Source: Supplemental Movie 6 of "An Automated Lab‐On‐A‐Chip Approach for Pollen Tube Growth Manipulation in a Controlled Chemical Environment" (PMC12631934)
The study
The authors grow single pollen tubes (PTs) of lily (Lilium longiflorum) in a microfluidic chip. Growth media with different calcium concentrations flow side by side through a 400 µm-wide main channel, and the boundaries (interfaces) between streams can be moved by changing the relative flow rates at constant total flow.

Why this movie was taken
It is one of the manually controlled experiments, in which an operator adjusts the pumps to place an interface at the tip of the growing tube. The middle stream contains 130 µM calcium (the optimal medium) and the two side streams 20 mM, the highest level used. Single greyscale fluorescence view: the tube is stained with Calcium Green-1 AM (intracellular calcium indicator), and Fluo-3, which detects free calcium in the medium, makes the side streams visible against the middle one. The movie opens with a title card. Playback is 120 times real speed; experiments were recorded at one frame every 3–5 s. No clock in the frames shown. Scale bar 100 µm.

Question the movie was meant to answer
How, if at all, does the growth of the tube respond when its tip meets the interface between the two calcium concentrations?

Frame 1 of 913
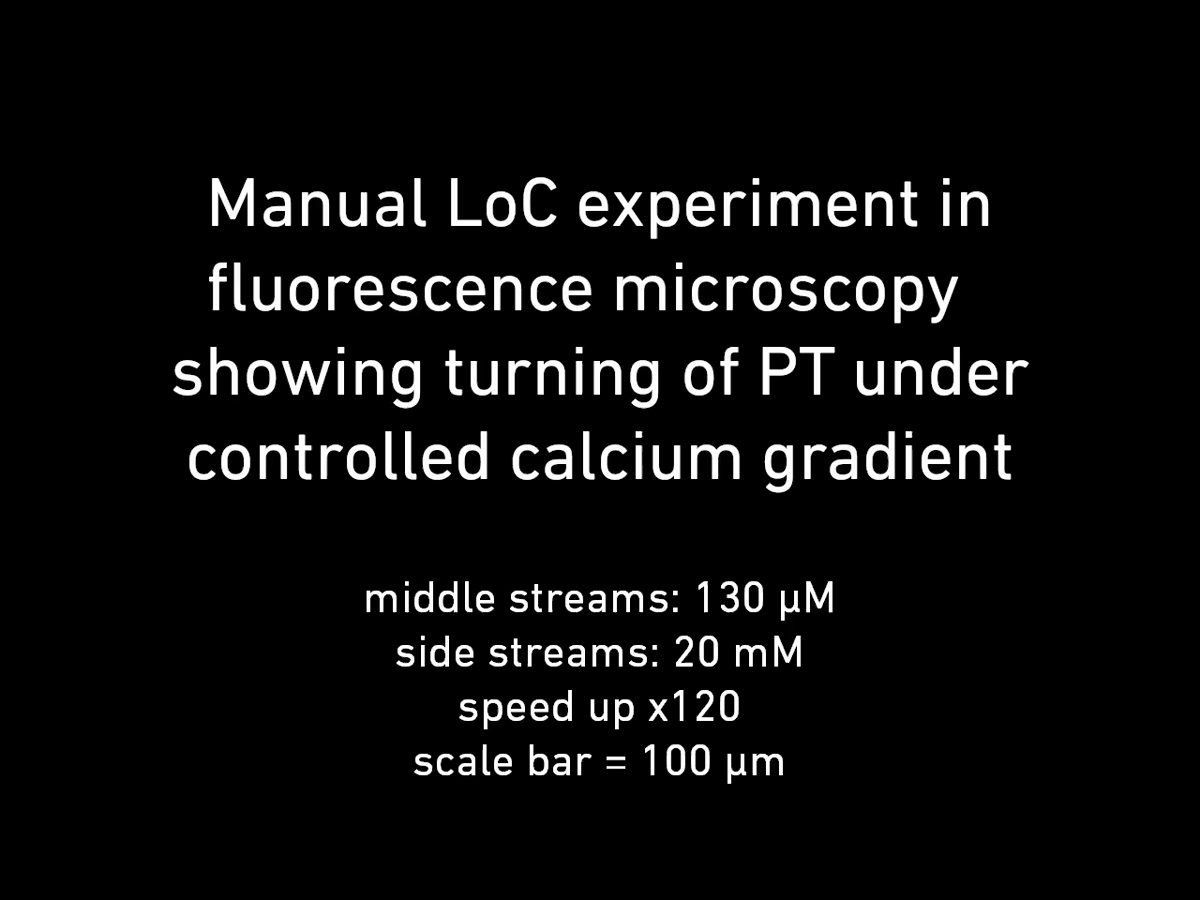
A lily pollen tube is a single cell that elongates only at its apex, and in the flower it carries the two sperm cells through the style to the ovule. Work on lily and other species shows how the tip grows: actin-driven streaming delivers vesicles of pectin and membrane to the apex, where turgor stretches the soft new wall. Calcium enters through apical channels and maintains a steep tip-high cytosolic gradient that guides actin turnover and secretion; shifting this gradient to one side can reorient growth. Outside the membrane, calcium also crosslinks de-esterified pectin into stiff gels (PMC5293803), so too much can slow or stop extension.

The experiment sets 130 µM medium beside 20 mM streams, about a 150-fold step, so one flank of a tip may meet far more calcium than the other. A turn could then come from asymmetric influx, from one-sided wall stiffening, or from both. Calcium Green-1 reports cytosolic calcium, although dye loading and cell thickness also affect its brightness. The study calibrated Fluo-3 in growth medium at pH 5.5 between 2 µM and 1 mM, so it can tell the streams apart, but 20 mM lies beyond that range and its glow is best read as a boundary marker.

No cell is visible yet. The title card announces turning, but the tube's starting direction, growth and calcium state remain unknown.

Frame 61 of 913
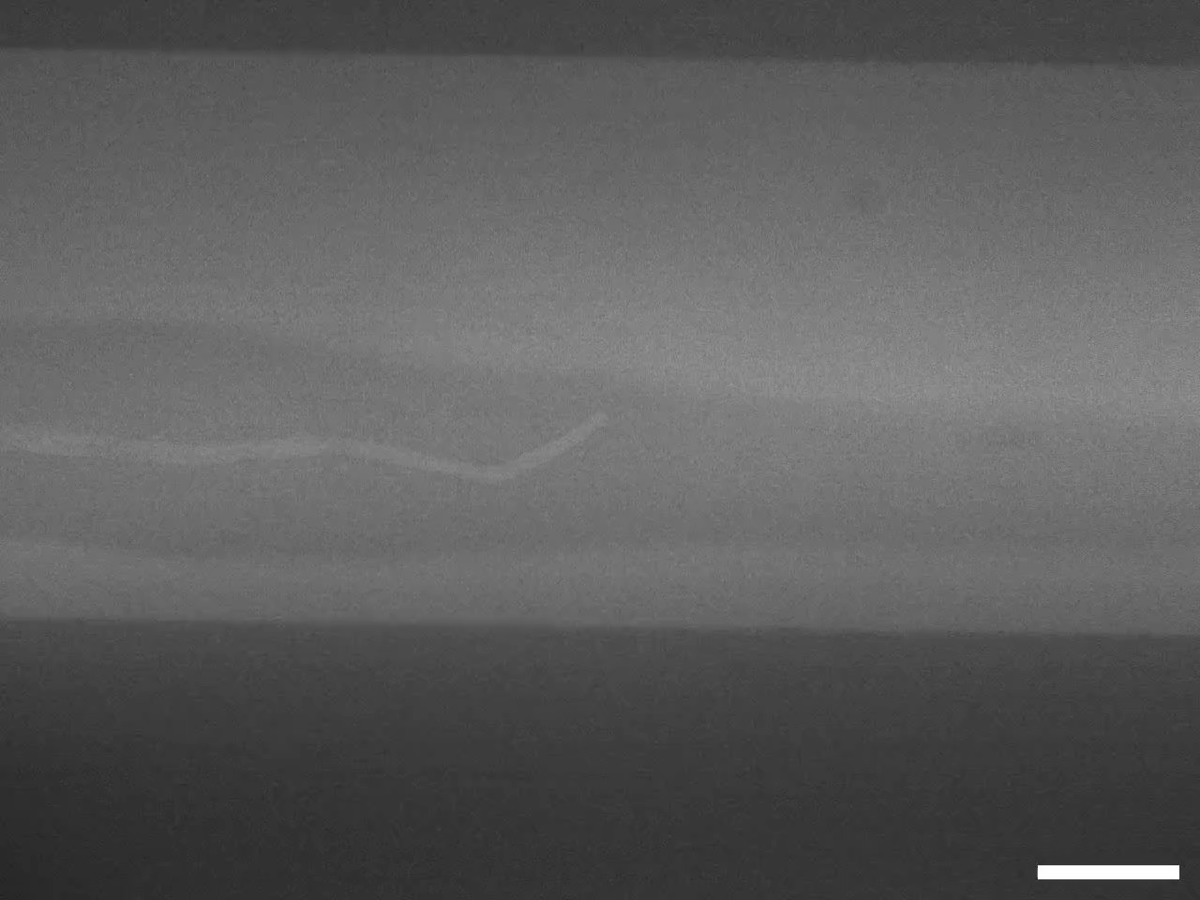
The tube lies wholly within the 130 µM middle stream, and its last 90 µm or so points obliquely toward the wider 20 mM side stream, with the tip roughly 20–30 µm short of that interface. Because only the apex extends, the shank preserves the tip's past headings. The gentle waves further back record small course changes, while the sharper bend, about 40°, marks where the growth site last shifted to one flank. At typical lily rates of 5–15 µm/min, that bend would be about 6–18 minutes old, so it was made before this view and its cause is unknown; it should not be counted as the response being tested.

Calcium Green-1 is present along the shank, but no tip-high gradient can be distinguished here. That does not show the gradient is absent, since glowing medium and whole-thickness imaging could hide a narrow apical zone. One view cannot establish growth, but if the tip is extending straight ahead, it will soon meet the calcium step obliquely, one flank first.

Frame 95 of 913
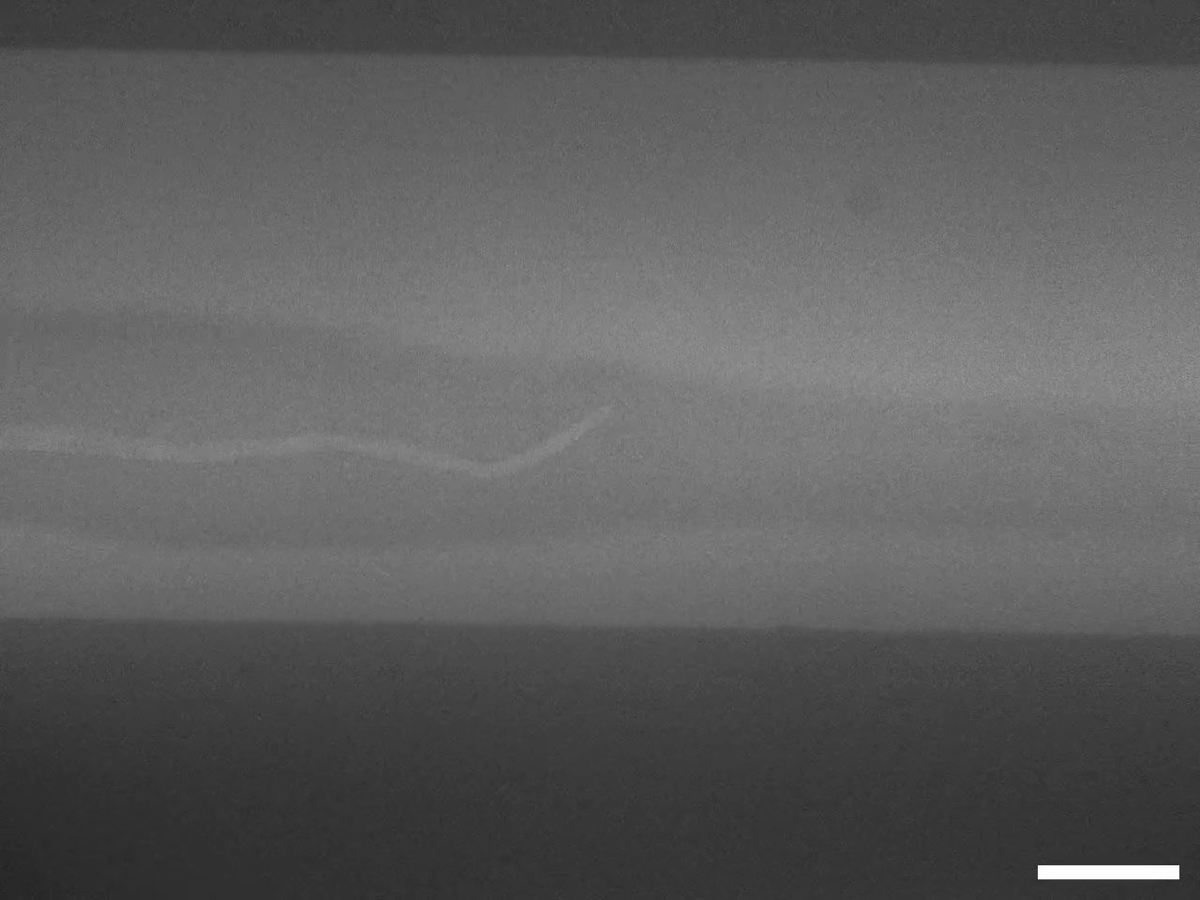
The tip barely extended along its existing heading, and a brief encounter with high calcium produced no visible turn or halt. The stretch from the old bend to the apex lengthened by only about 4–6 µm; at 3–5 s per frame this took about 2–3 minutes, or some 1.5–3 µm/min, slow for a lily tube. It was already slow before the stream arrived, so calcium contact need not be the reason. The whole tube also swayed a few micrometres toward the retreating interface and partly back; since the shank does not elongate, that is passive flexing of a loosely held tube, and it can pass for apical advance.

The interface first retreated, then swept onto the apex and stayed for one to two minutes before withdrawing. Contact thus came from the operator moving the stream, not from the tube growing into it, as I had anticipated.

So short a contact, at this pace, adds less than one tube diameter of new wall, so even a redirected growth site might leave no bend yet. Calcium Green-1 shows no clear apical rise, though the Fluo-3 glow could mask one.

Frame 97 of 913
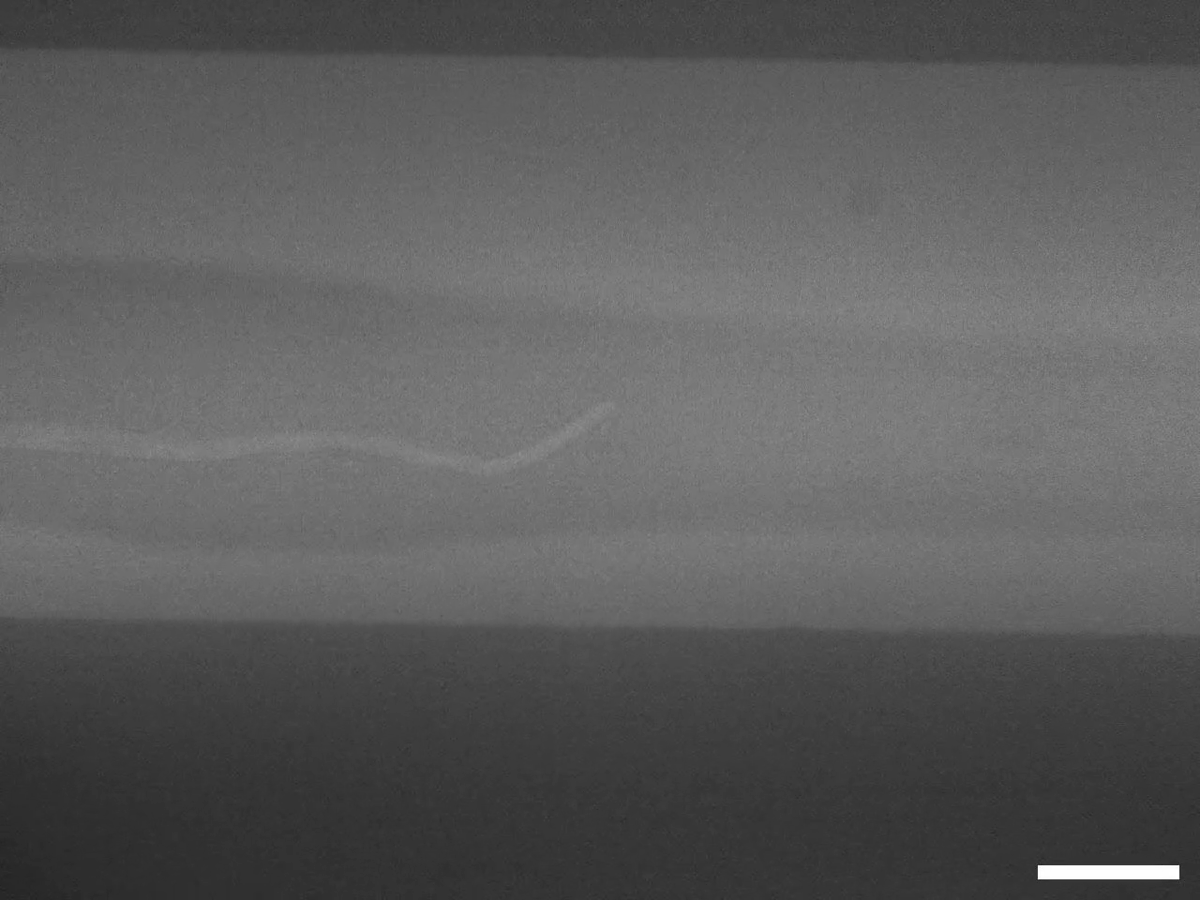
The tube showed no resolvable growth or turning here; its surroundings changed instead. Over two frames, about 6–10 seconds, the nearer 20 mM stream drew back from roughly 30 to 70 µm from the apex. At the earlier 1.5–3 µm/min, the tip would add well under 1 µm, too little to see, so its almost unchanged position does not mean growth stopped. The old bend and the shank behind it shifted by a micrometre or two; as that wall no longer extends, this is probably passive flexing as the flow was rebalanced.

The medium around and ahead of the apex glows more evenly than before. Some calcium-rich medium may linger there, for instance in slow layers near the channel walls, so a clear return to 130 µM at the membrane cannot be assumed. The last few micrometres of the tip look faintly flattened in heading, but this is too close to noise to call a response.

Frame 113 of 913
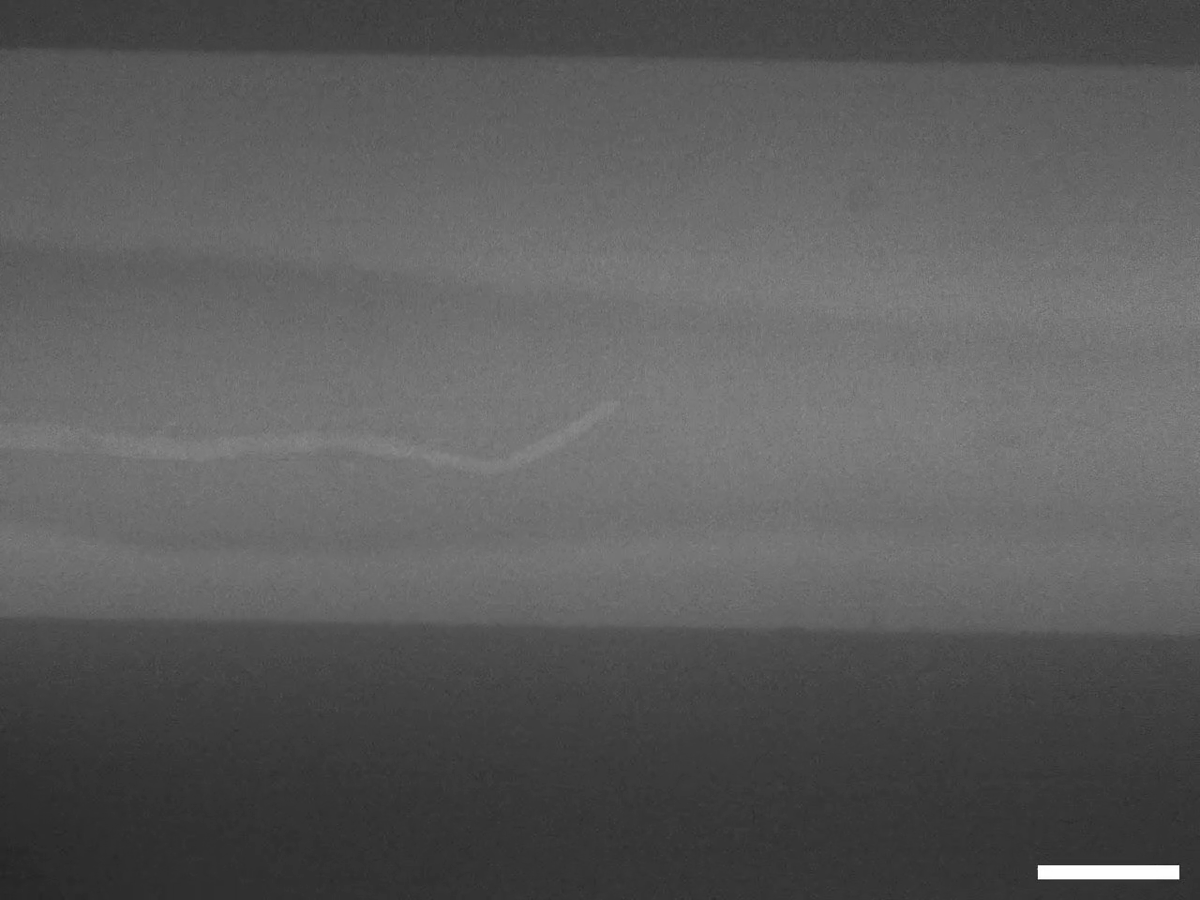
The tube kept growing slowly: the apex held its oblique heading and gained about 2–3 µm in about 50–80 s, or some 2–4 µm/min, no slower than before and during the first contact. The bend stayed in place within a few micrometres, so a little of this gain could still be passive movement of the shank. Since the pace did not drop after 20 mM calcium withdrew or rise at once on return to low calcium, this slow spell looks like the tube's own rate at this time, and no after-effect of pectin stiffening or disturbed secretion can be claimed.

The nearer interface moved roughly another 10–15 µm away within the first few frames and then held, so the tip had no renewed contact with it. The glow ahead of the apex persisted despite continuous flow, making leftover medium a weaker explanation than I suggested; overlapping stream layers or uneven illumination are possible. Calcium Green-1 still shows no clear apical change, and no new bend has formed.

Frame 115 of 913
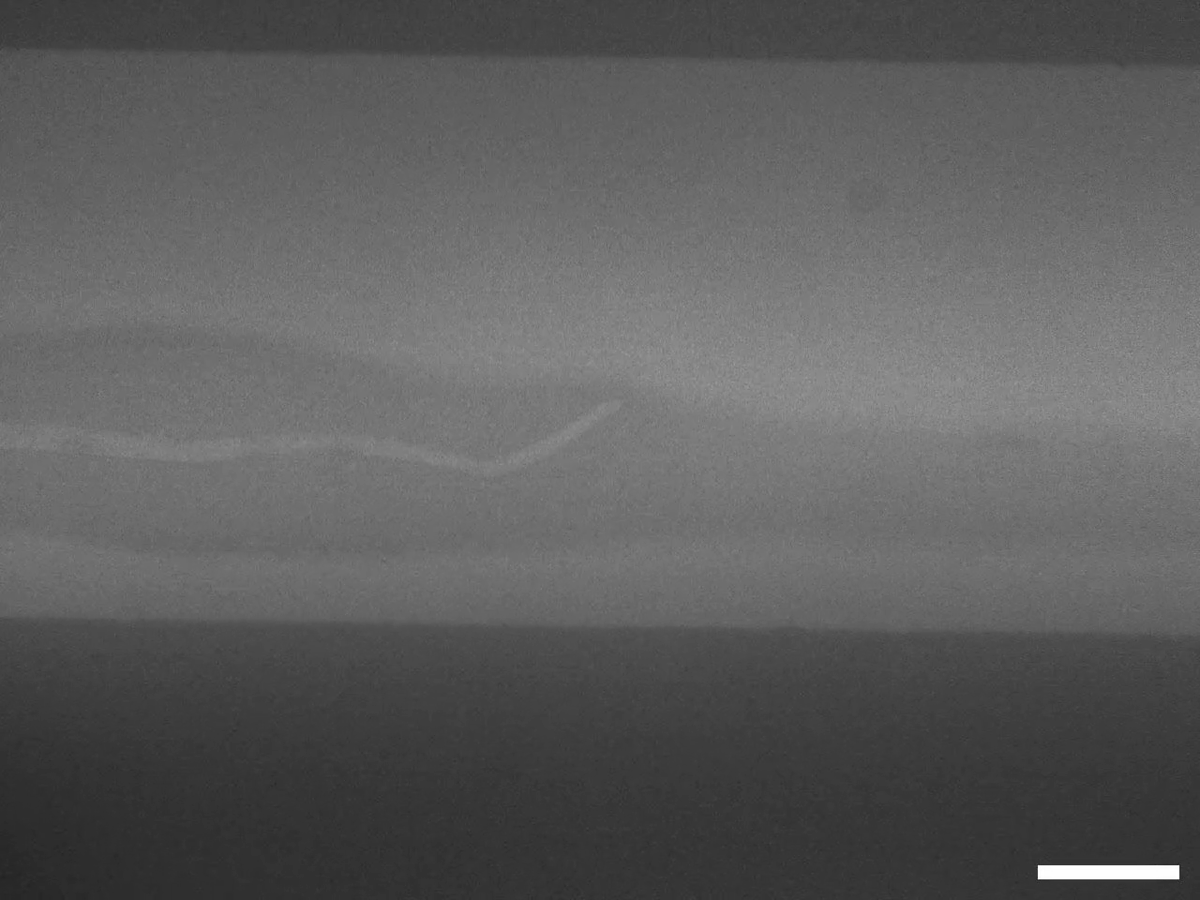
The tip is being challenged again, but it has not visibly responded. Over about 6–10 seconds the operator swung the nearer 20 mM stream back from roughly 75 µm away to within about 10–20 µm of the apex, and just ahead of the tip the boundary now dips across its heading. Apex and old bend stayed in place, as expected when growth at the recent 2–4 µm/min would add well under 1 µm, so this interval says nothing about the growth rate under the new stimulus.

The tube is set up for an uneven stimulus: the flank facing the interface should meet more calcium than the opposite one. Calcium diffuses such distances in a fraction of a second, so the real step is probably blurred and the apex may already sense some increase before the visible edge reaches it. Any asymmetric influx or wall stiffening would remain hidden here; Calcium Green-1 shows no resolvable apical change.

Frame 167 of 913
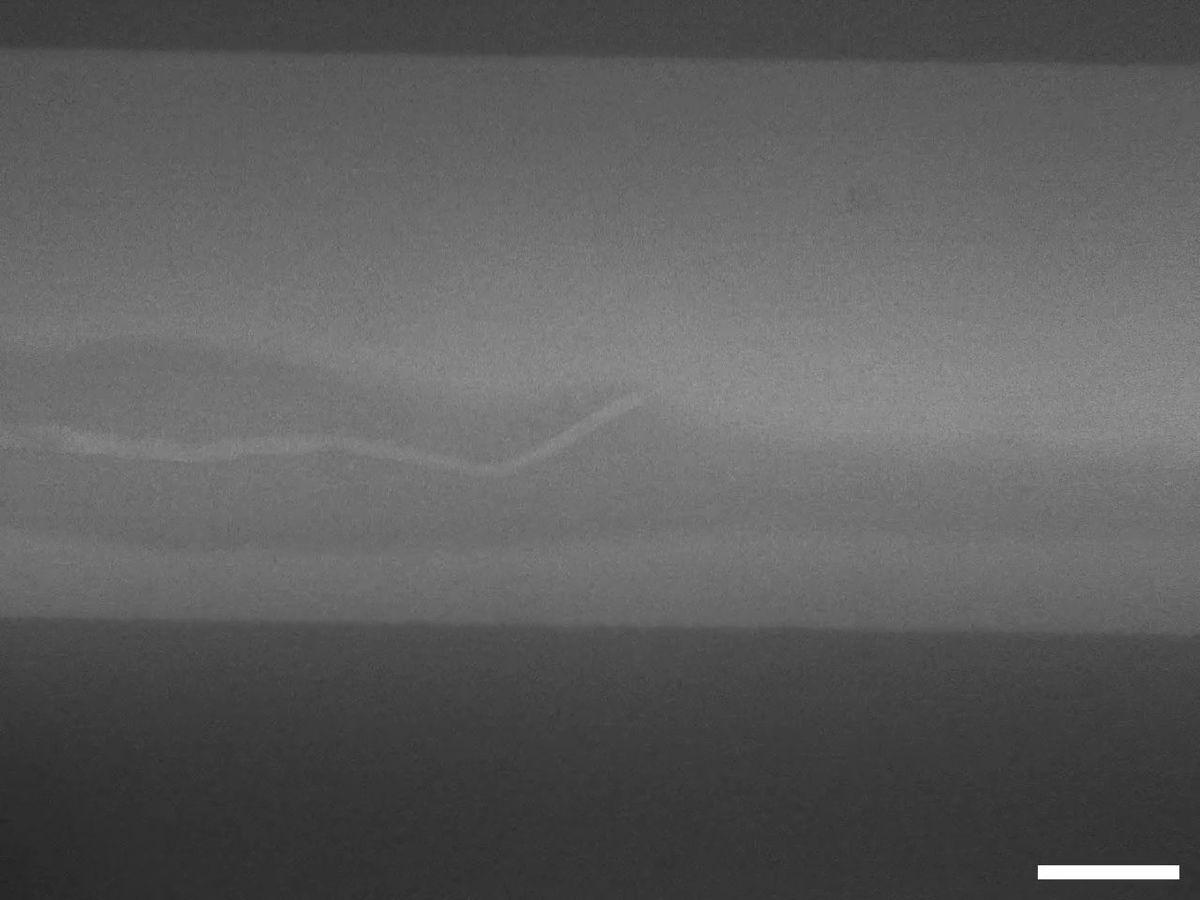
The tube speeds up with its tip held at the calcium step, and the wall it builds there is already turned slightly away, so 20 mM calcium beside and ahead of the apex has not stopped extension. From the old bend to the apex it gained roughly 17–19 µm in about 2.5–4.5 minutes, or some 4–7 µm/min, about twice its earlier pace.

The older stretch rises toward the stream at about 33°, but the new wall runs at only about 20°. The old bend hardly moved, so this is mostly growth rather than flexing, and the growth site has probably shifted a little toward the flank facing away from high calcium. The change is small, about 10–15°, and the glow at the tip could pull the apparent midline, so it is a candidate turn whose test is whether it persists once the stream withdraws.

The nearer interface closed in early and then stayed close, its edge curving around the advancing tip. The tube may be deflecting the flow and carrying a thin layer of low-calcium medium, which would soften the stimulus. Calcium Green-1 shows no clear apical or one-sided rise against the glowing medium.

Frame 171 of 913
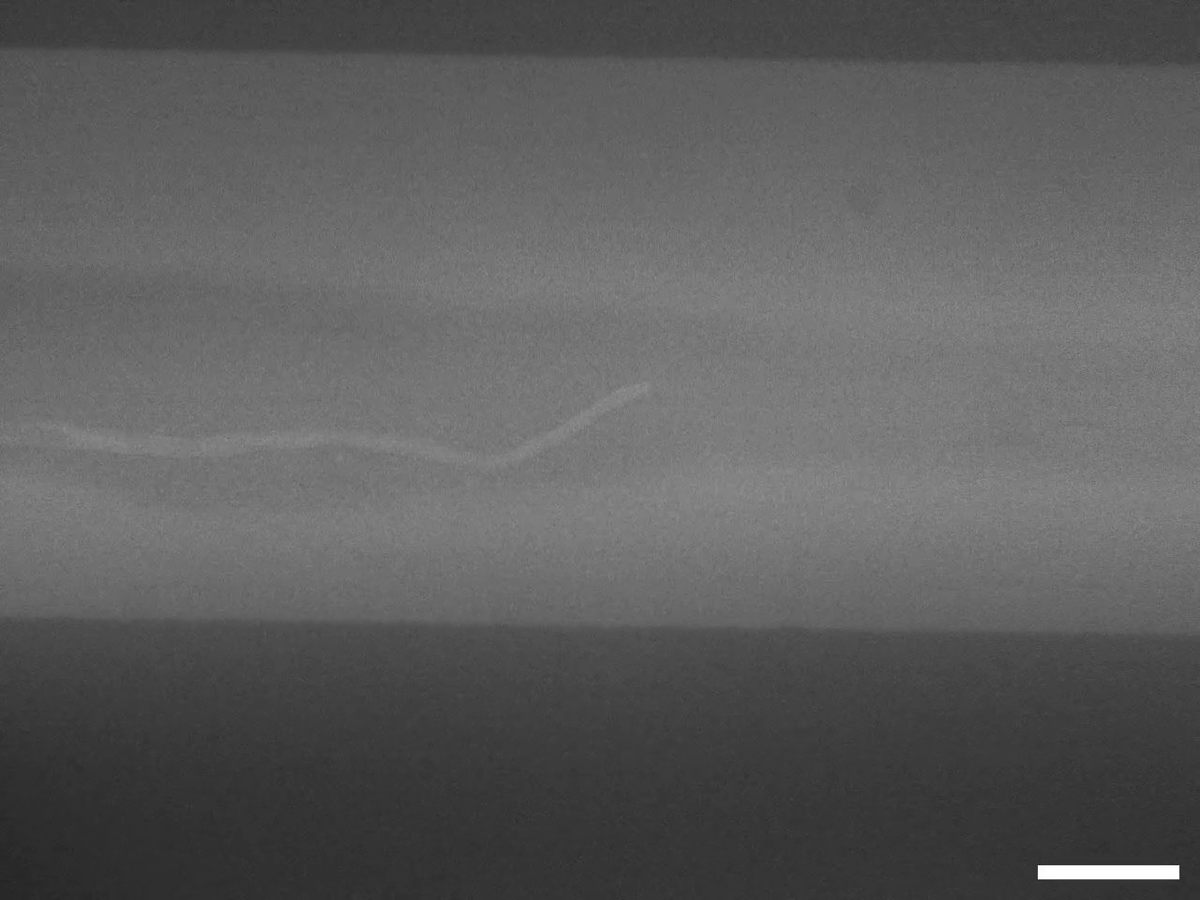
The tip has been released from close contact with the 20 mM stream, and its last 15–20 µm lies flatter than the wall behind it, closer to the channel axis and slightly away from that stream. Over about 12–20 s, the operator drew the nearer interface back to roughly 50 µm from the apex while the opposite side stream widened toward the shank.

At 4–7 µm/min, the tube would add only about 1–2 µm in this time, so the flatter stretch was built during the long contact and is now easier to see as the Fluo-3 glow recedes. The visible tip also lengthened by about 4 µm, more than growth allows, so the glow had probably hidden the thin apex. The tube, including its old bend, shifted about 4 µm toward the receding stream without rotating, which is passive displacement by the changing flow and does not account for the flattening.

The growth site has probably moved slightly to the flank away from high calcium; continued growth on this heading would confirm it. Calcium Green-1 shows no clear one-sided signal.

